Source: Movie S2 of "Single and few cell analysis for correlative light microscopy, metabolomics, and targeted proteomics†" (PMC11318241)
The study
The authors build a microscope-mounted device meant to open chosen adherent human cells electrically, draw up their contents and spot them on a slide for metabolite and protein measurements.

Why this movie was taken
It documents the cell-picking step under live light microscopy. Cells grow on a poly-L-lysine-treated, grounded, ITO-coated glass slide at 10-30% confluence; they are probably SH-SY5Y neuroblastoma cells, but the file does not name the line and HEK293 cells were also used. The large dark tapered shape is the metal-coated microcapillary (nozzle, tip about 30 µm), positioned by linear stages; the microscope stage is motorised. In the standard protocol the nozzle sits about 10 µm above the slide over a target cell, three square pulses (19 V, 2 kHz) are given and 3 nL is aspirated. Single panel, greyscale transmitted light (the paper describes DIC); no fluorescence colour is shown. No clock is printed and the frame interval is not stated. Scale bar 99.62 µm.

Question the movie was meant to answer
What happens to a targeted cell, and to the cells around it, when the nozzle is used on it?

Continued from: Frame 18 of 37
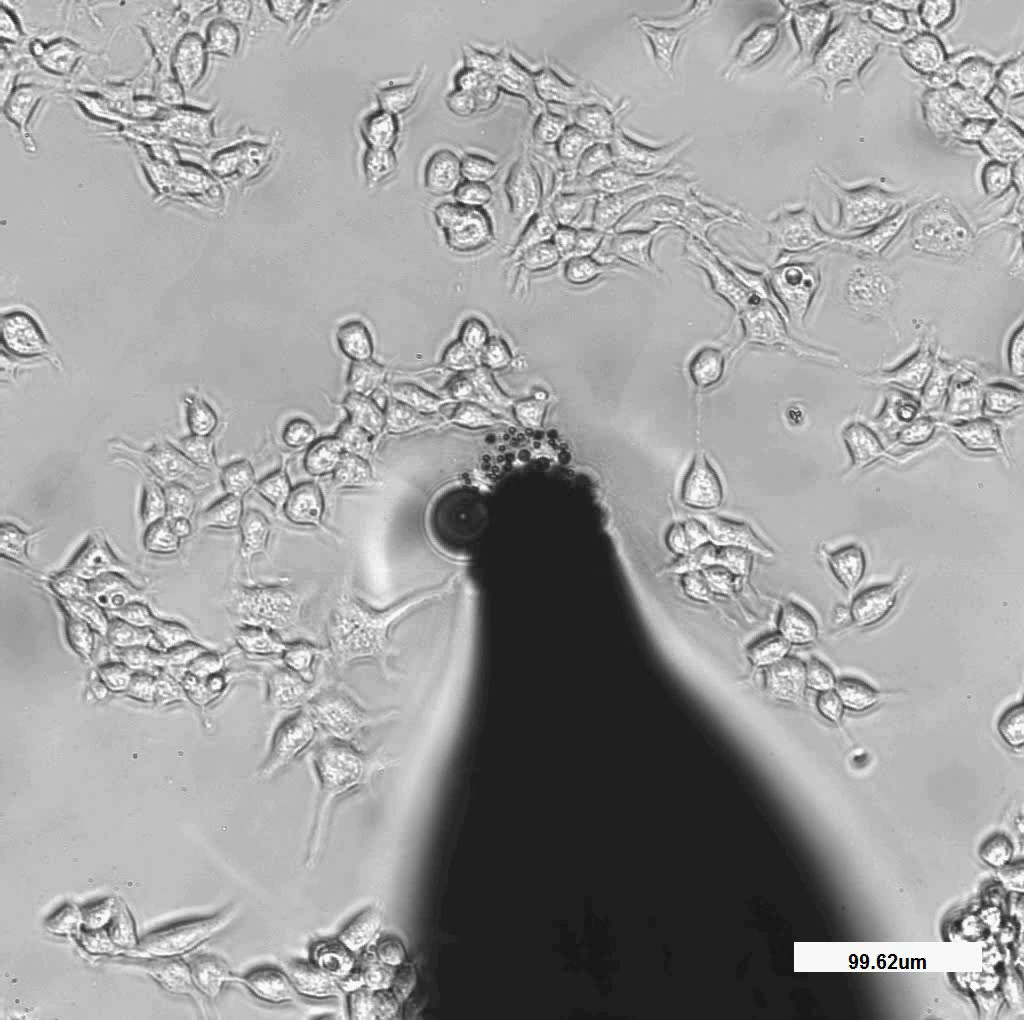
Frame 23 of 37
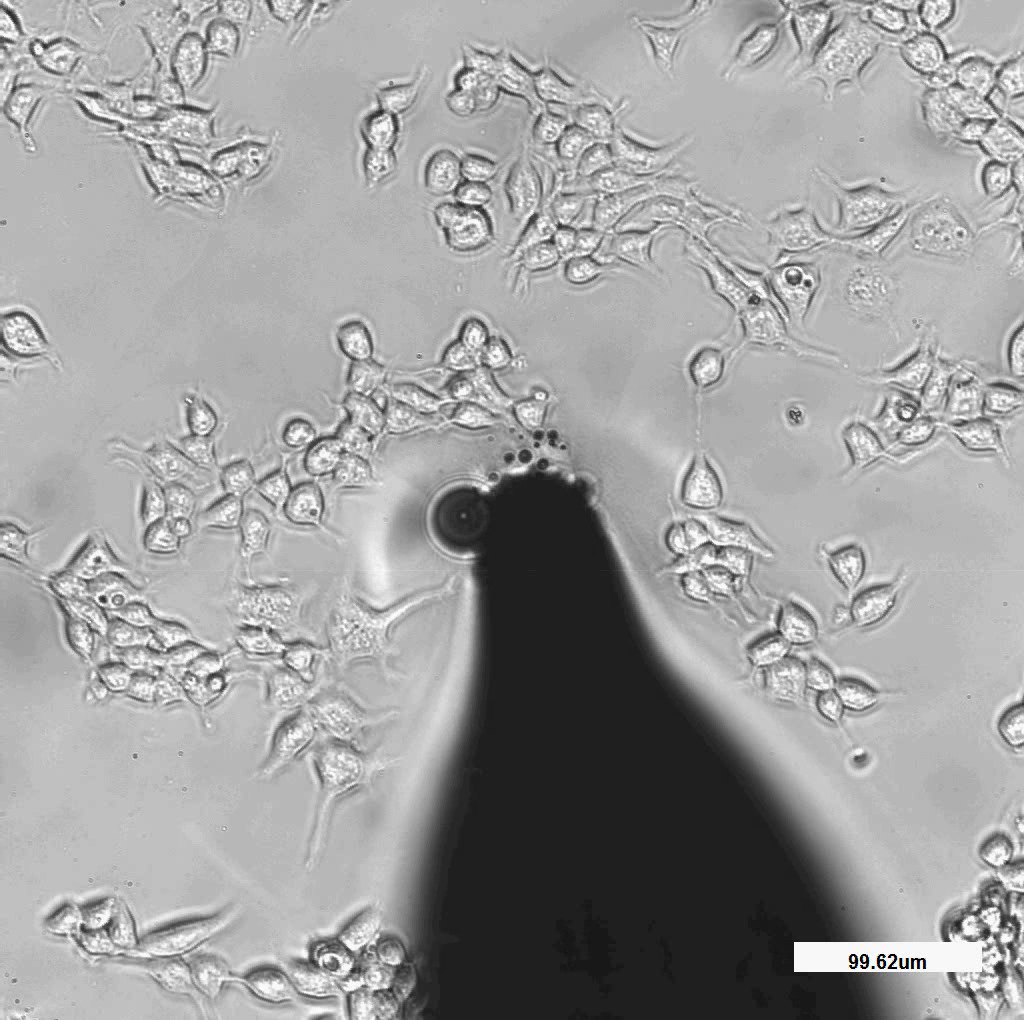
Gas production has probably stopped, and the microbubbles are dissolving back into the medium, so the pulses appear to be over. The slide's darkening, complete when the gas first appeared, has not deepened either. Most of the smallest bubbles shrink and vanish in place, while the large one shrinks only from about 36 to 35 µm. Surface tension gives small bubbles the highest internal pressure, so they should dissolve first. This supports a brief burst of electrolysis.

A few bubbles do something different. In the last step, one about 8 µm across and another close to the tip disappear at once, while smaller ones farther away remain. They may have detached, merged with other gas or been drawn off by brief suction. No stream toward the nozzle is seen, so aspiration is neither shown nor excluded; three nanolitres would fill a hemisphere about 110 µm in radius.

Where bubbles have cleared, the target's concave, beaded edge is no longer recognisable; only faint pale spikes lie near its place. The target has thus changed visibly since the gas appeared. The exposed chain cells stay refractile and anchored, and the teardrop cell's strand remains straight. Visible damage to cell bodies has not spread, although reversible permeabilisation could go unseen.

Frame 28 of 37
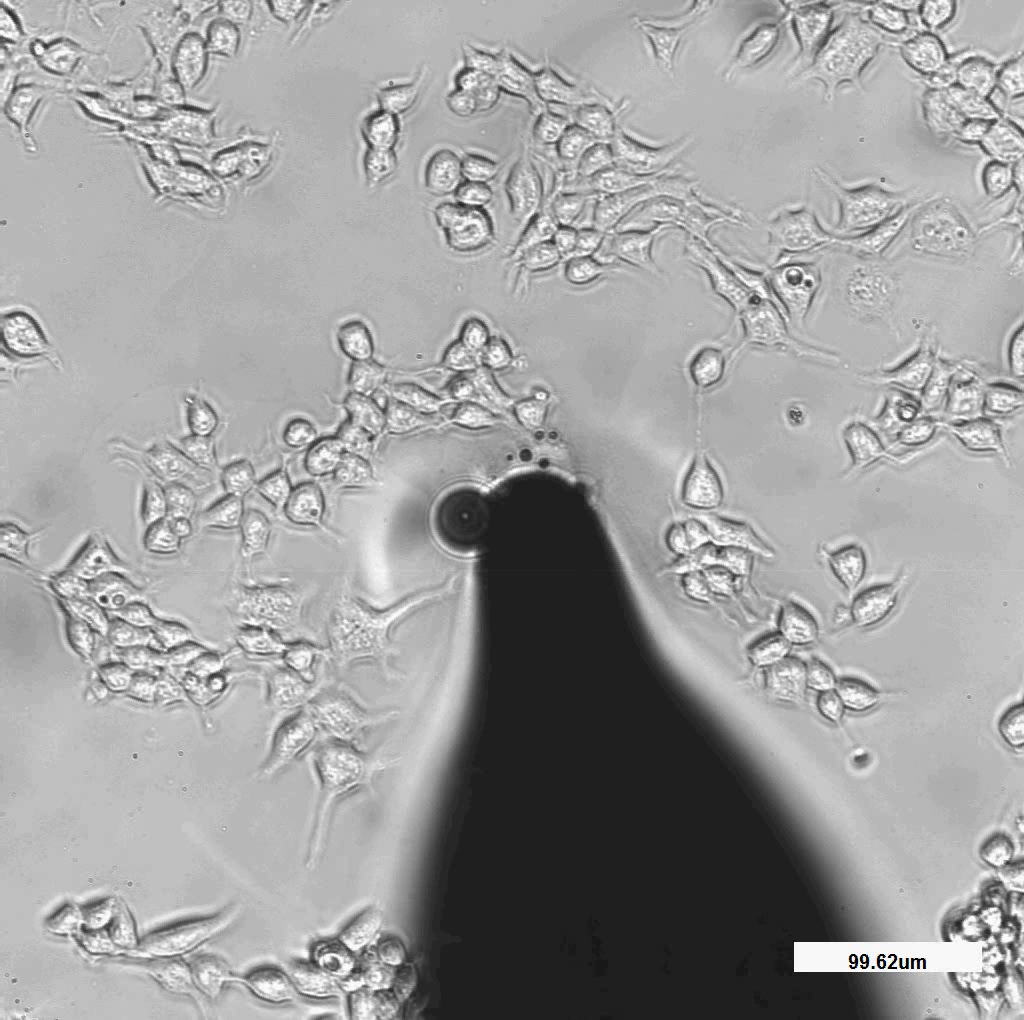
The cells around the nozzle enter a quiet period while the leftover gas keeps dissolving. The smallest bubbles ahead of the tip have gone and the larger ones shrink where they sit, with no new ones forming. This fits pulses that have ended. The large bubble shrinks only slightly, to about 33 µm, and the darkening of the slide is unchanged.

As the bubbles clear, a pale area with a smooth, outward-curving border lies ahead of the tip. It is not the target's old edge coming back: that edge was concave and lay on the other side of the tip, where nothing like it can now be found. The pale area reaches beyond the cell's former outline. It could be membrane or cell material pushed outward, or an imprint left where gas covered the slide. It is not streaming into the nozzle, so ongoing suction is not evident.

The nearest chain cells, including the one beside the bubbles, keep refractile bodies without visible swelling or blebbing, and the teardrop cell's strand stays straight. The fine process tips that the chain had extended toward the target cannot be traced, although bubbles still cover part of their course. Delayed injury or resealed pores remain possible, and aspiration still cannot be confirmed.

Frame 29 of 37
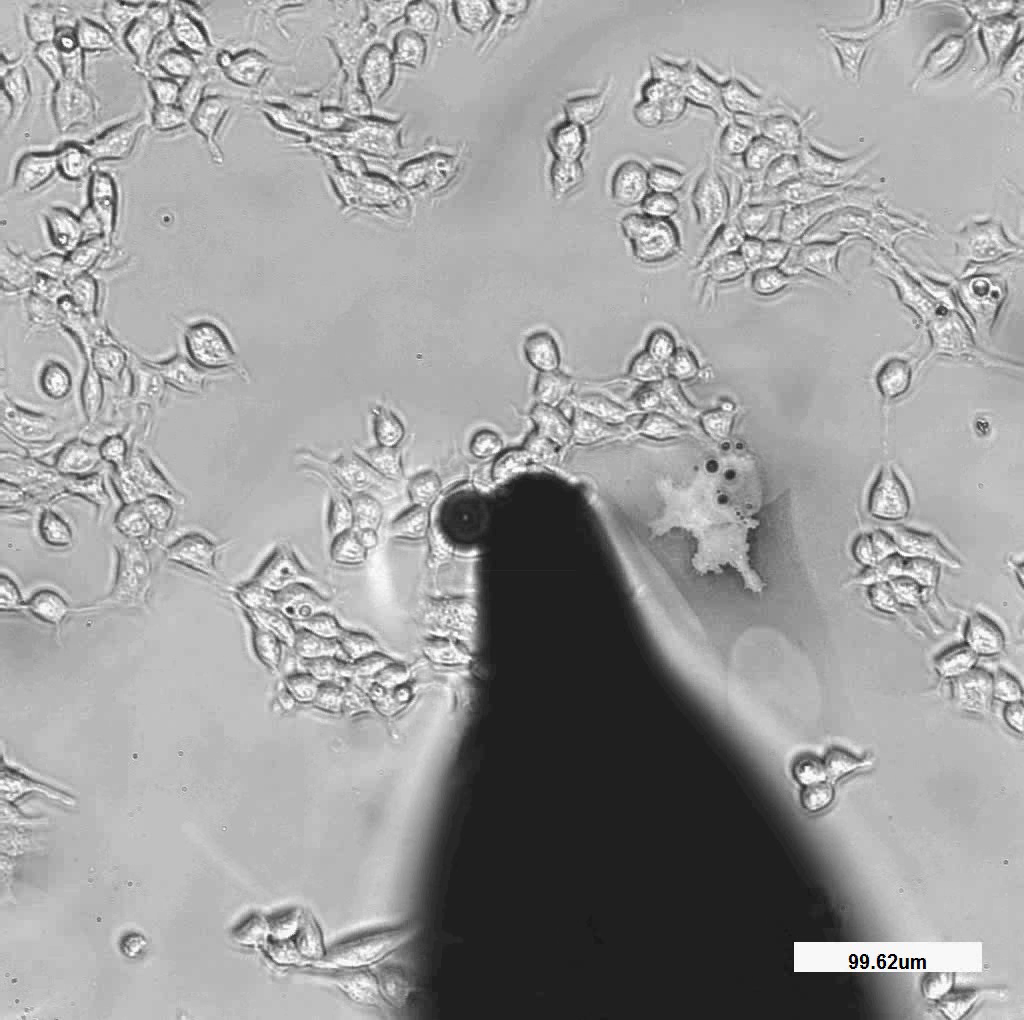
The target site, uncovered as the stage carries the slide about 100 µm aside, is drastically altered. Where the flat, granular cell went under the tip there is now a pale, sharply ragged patch roughly 60 by 70 µm with spiky extensions, and no recognisable cell body. The cell was probably opened and lost most of its contents, leaving flattened remains or a footprint, but aspiration itself was not seen.

The patch lies in a zone that tapers like the nozzle and is much darker than the glass outside it, so the darkening seen with the gas burst was strongest beneath the shaft. The patch itself remains about as bright as unaltered slide. The cell therefore probably still covered the coating during the pulses and shielded it from reduction; stripped coating is less likely. A smooth, rounded area beside the patch, under the bubbles, is only partly darkened. A bubble or blister resting there could have given partial cover, though retained membrane is possible.

The small bubbles travel with the slide, so they sit on the glass or cell remains, while the large one clings to the nozzle. The chain cell touching the bubbles keeps a refractile, anchored body, but the fine process tips that had reached toward the target are not seen. The teardrop cell's strand remains straight, so the severe damage is local.

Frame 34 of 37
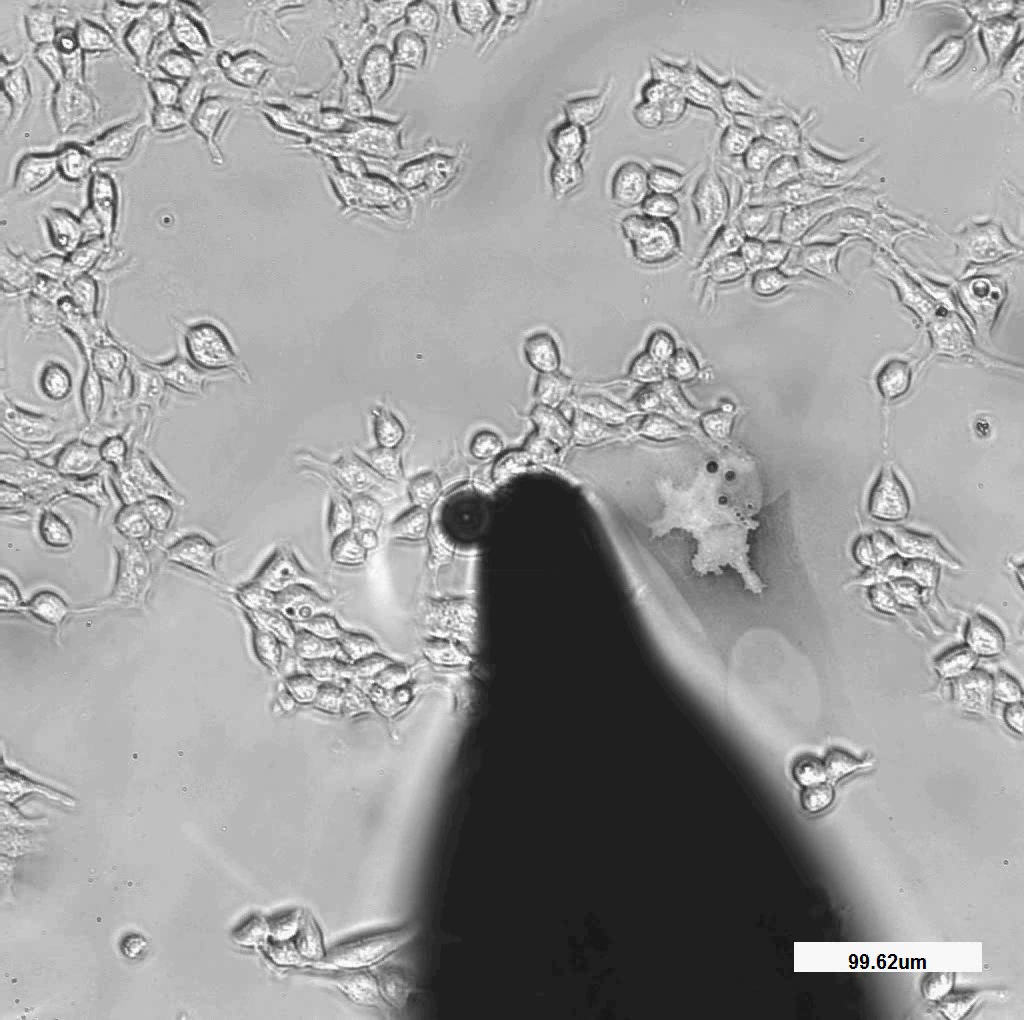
The target shows no recovery: its pale, ragged patch keeps the same outline and spikes, neither re-spreading, retracting nor dispersing. A living cell might also hold still over a short interval, but this fixed shape better suits inert remains, or a footprint in the slide coating, than a cell actively repairing itself. The smooth, rounded area beside it also persists; an imprint of gas would do so, but attached membrane cannot be excluded.

The darker zone does not fade or spread, as expected if the pulses permanently reduced the ITO. A smooth, pale oval within it, beside the shaft, is equally stable; perhaps gas trapped there shielded the coating from current.

The leftover gas keeps dissolving, with the bubbles nearest the chain cell vanishing and the others shrinking. As they clear, that cell's body still looks refractile and anchored, but the two fine processes that crossed beside it toward the target are not restored to view: only blurred, beaded traces lie along their course. They may have been damaged or retracted, or be masked by the altered glass. This is the one visible change in a neighbour. The teardrop cell's strand stays straight, and membrane permeability remains untested.

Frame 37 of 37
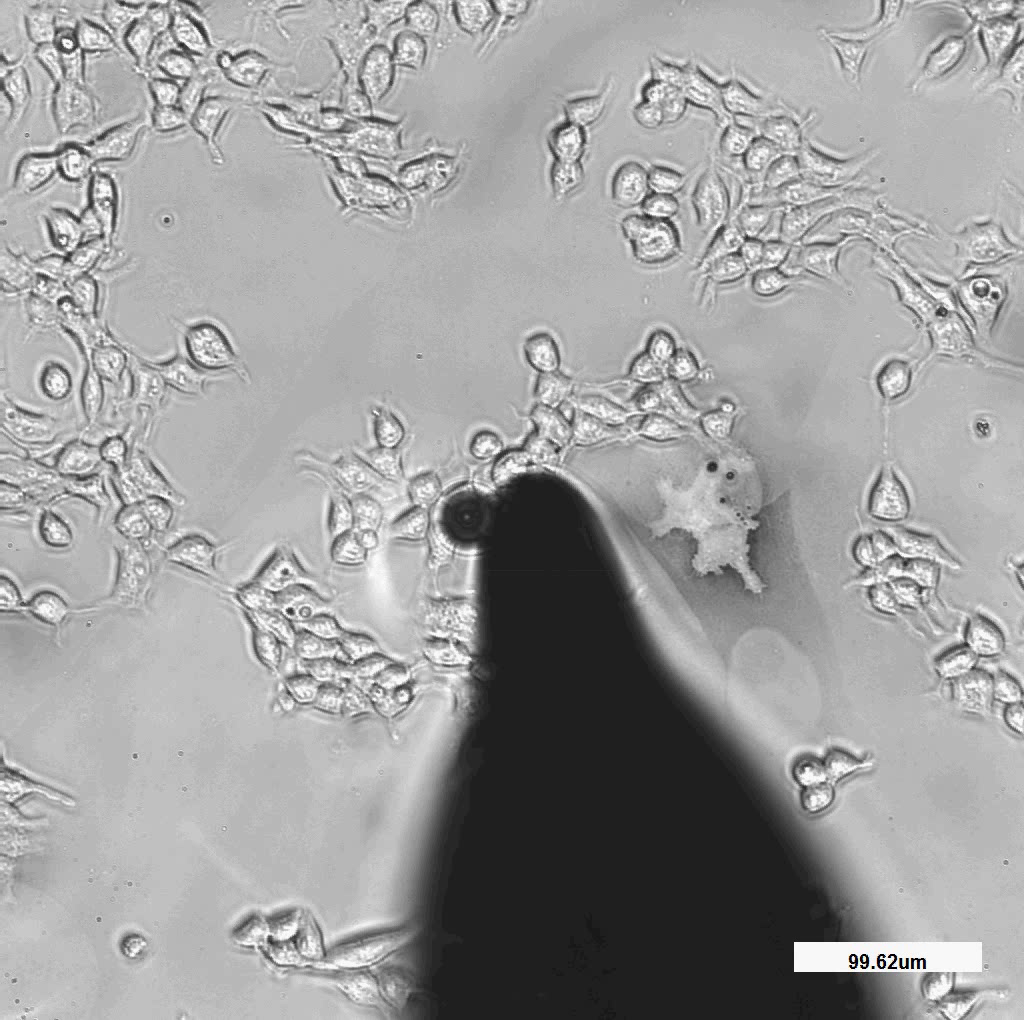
The system has settled, with only the last gas still slowly dissolving: the bubbles on the target's remains shrink slightly, and no new ones form. The slide darkens no further, so there is no sign of a second set of pulses on the cells now touching the tip. The ragged patch and darker zone keep their outlines. The target therefore shows no visible repair or re-spreading, as expected for remains without a working membrane and cytoskeleton, although some cell material could still be attached.

The nearest chain cells keep refractile borders and contacts, and the strand from the teardrop-shaped cell stays straight. The exception is the pair of fine processes closest to the target, which still cannot be traced although the bubbles over them have gone. The movie thus supports drastic disruption at the target and, among visible neighbours, a change limited to these thin extensions. It does not show the contents entering the nozzle, and electrolysis or heating may have contributed to the damage. Neighbours could still have transient pores or die later; a membrane-impermeant dye and longer observation would test that.

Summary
The method relies on a field between the metal nozzle and grounded slide to break a cell's membrane barrier, so that contents can be drawn off while adhesions hold neighbours in place. No clock is shown, so times are frame numbers. Frames 1–6 and 11–28 share one nozzle-over-target position, while frames 7–10 were a look aside that shows the target before any gas: a flat, granular, spread cell, probably alive. Cells stayed attached through every stage move. Between frames 17 and 18, gas erupted around the tip and the bare slide darkened out to about 150 µm, probably from electrolysis and ITO reduction during the pulses. The darkening then stayed fixed while small bubbles dissolved. The target's old edge was no longer recognisable by frame 23. When the slide moved at frame 29, the target had become a pale, ragged patch within the darkest zone, and it did not recover through frame 37. Visible neighbours kept their bodies and contacts, but the fine processes nearest the target could no longer be traced.

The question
The movie answers this partly. Frames 8 and 37 share the same stage position and make a direct before-and-after comparison: the target loses its granular cell body, leaving a flat patch of similar outline. The adjacent chain cells keep refractile bodies, but two thin processes reaching toward the target are reduced to blurred, beaded traces. The target's exposed edge dates at least part of the change to the gas burst or the few frames after it. The strand from the teardrop-shaped cell stays straight, so visible disruption is local. The nozzle hides the opening, and no frame shows contents entering it; lysis without capture remains possible. Neighbours' membrane permeability and later survival are untested.

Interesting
1. The patch broadly preserves the target's earlier shape, including its trailing process (frames 8 and 37), and stays about as bright as unaltered slide. ITO is known to darken irreversibly when reduced alongside hydrogen release (PMC10895603), so the attached cell probably shielded the coating, leaving a footprint. Fairly sure. Stain for membrane, actin and DNA afterwards, and image the coating by electron microscopy; repeat on bare slide.

2. A smooth, rounded area absent in frame 8 is partly visible by frame 23 and borders the patch in frames 29–37. It is only partly darkened, with a smooth edge like the pale oval beside the shaft, so a bubble's imprint is perhaps likelier than a swollen membrane remnant. Low confidence. A membrane dye with a cytosolic marker would separate these, and would show whether contents leak or are aspirated.

3. The darkening maps where current reached the slide: it surrounds neighbours tens of micrometres from the tip, yet is much weaker beneath them. They may escape poration, or reseal quickly; shape cannot tell. The lost fine processes suggest that thin extensions close to the target are the most exposed, whether to the field, the gas or contact with the target. Confident about the map, unsure about cause. Add a membrane-impermeant dye during pulsing and a second one later, with calcium and pH imaging and a day's follow-up.

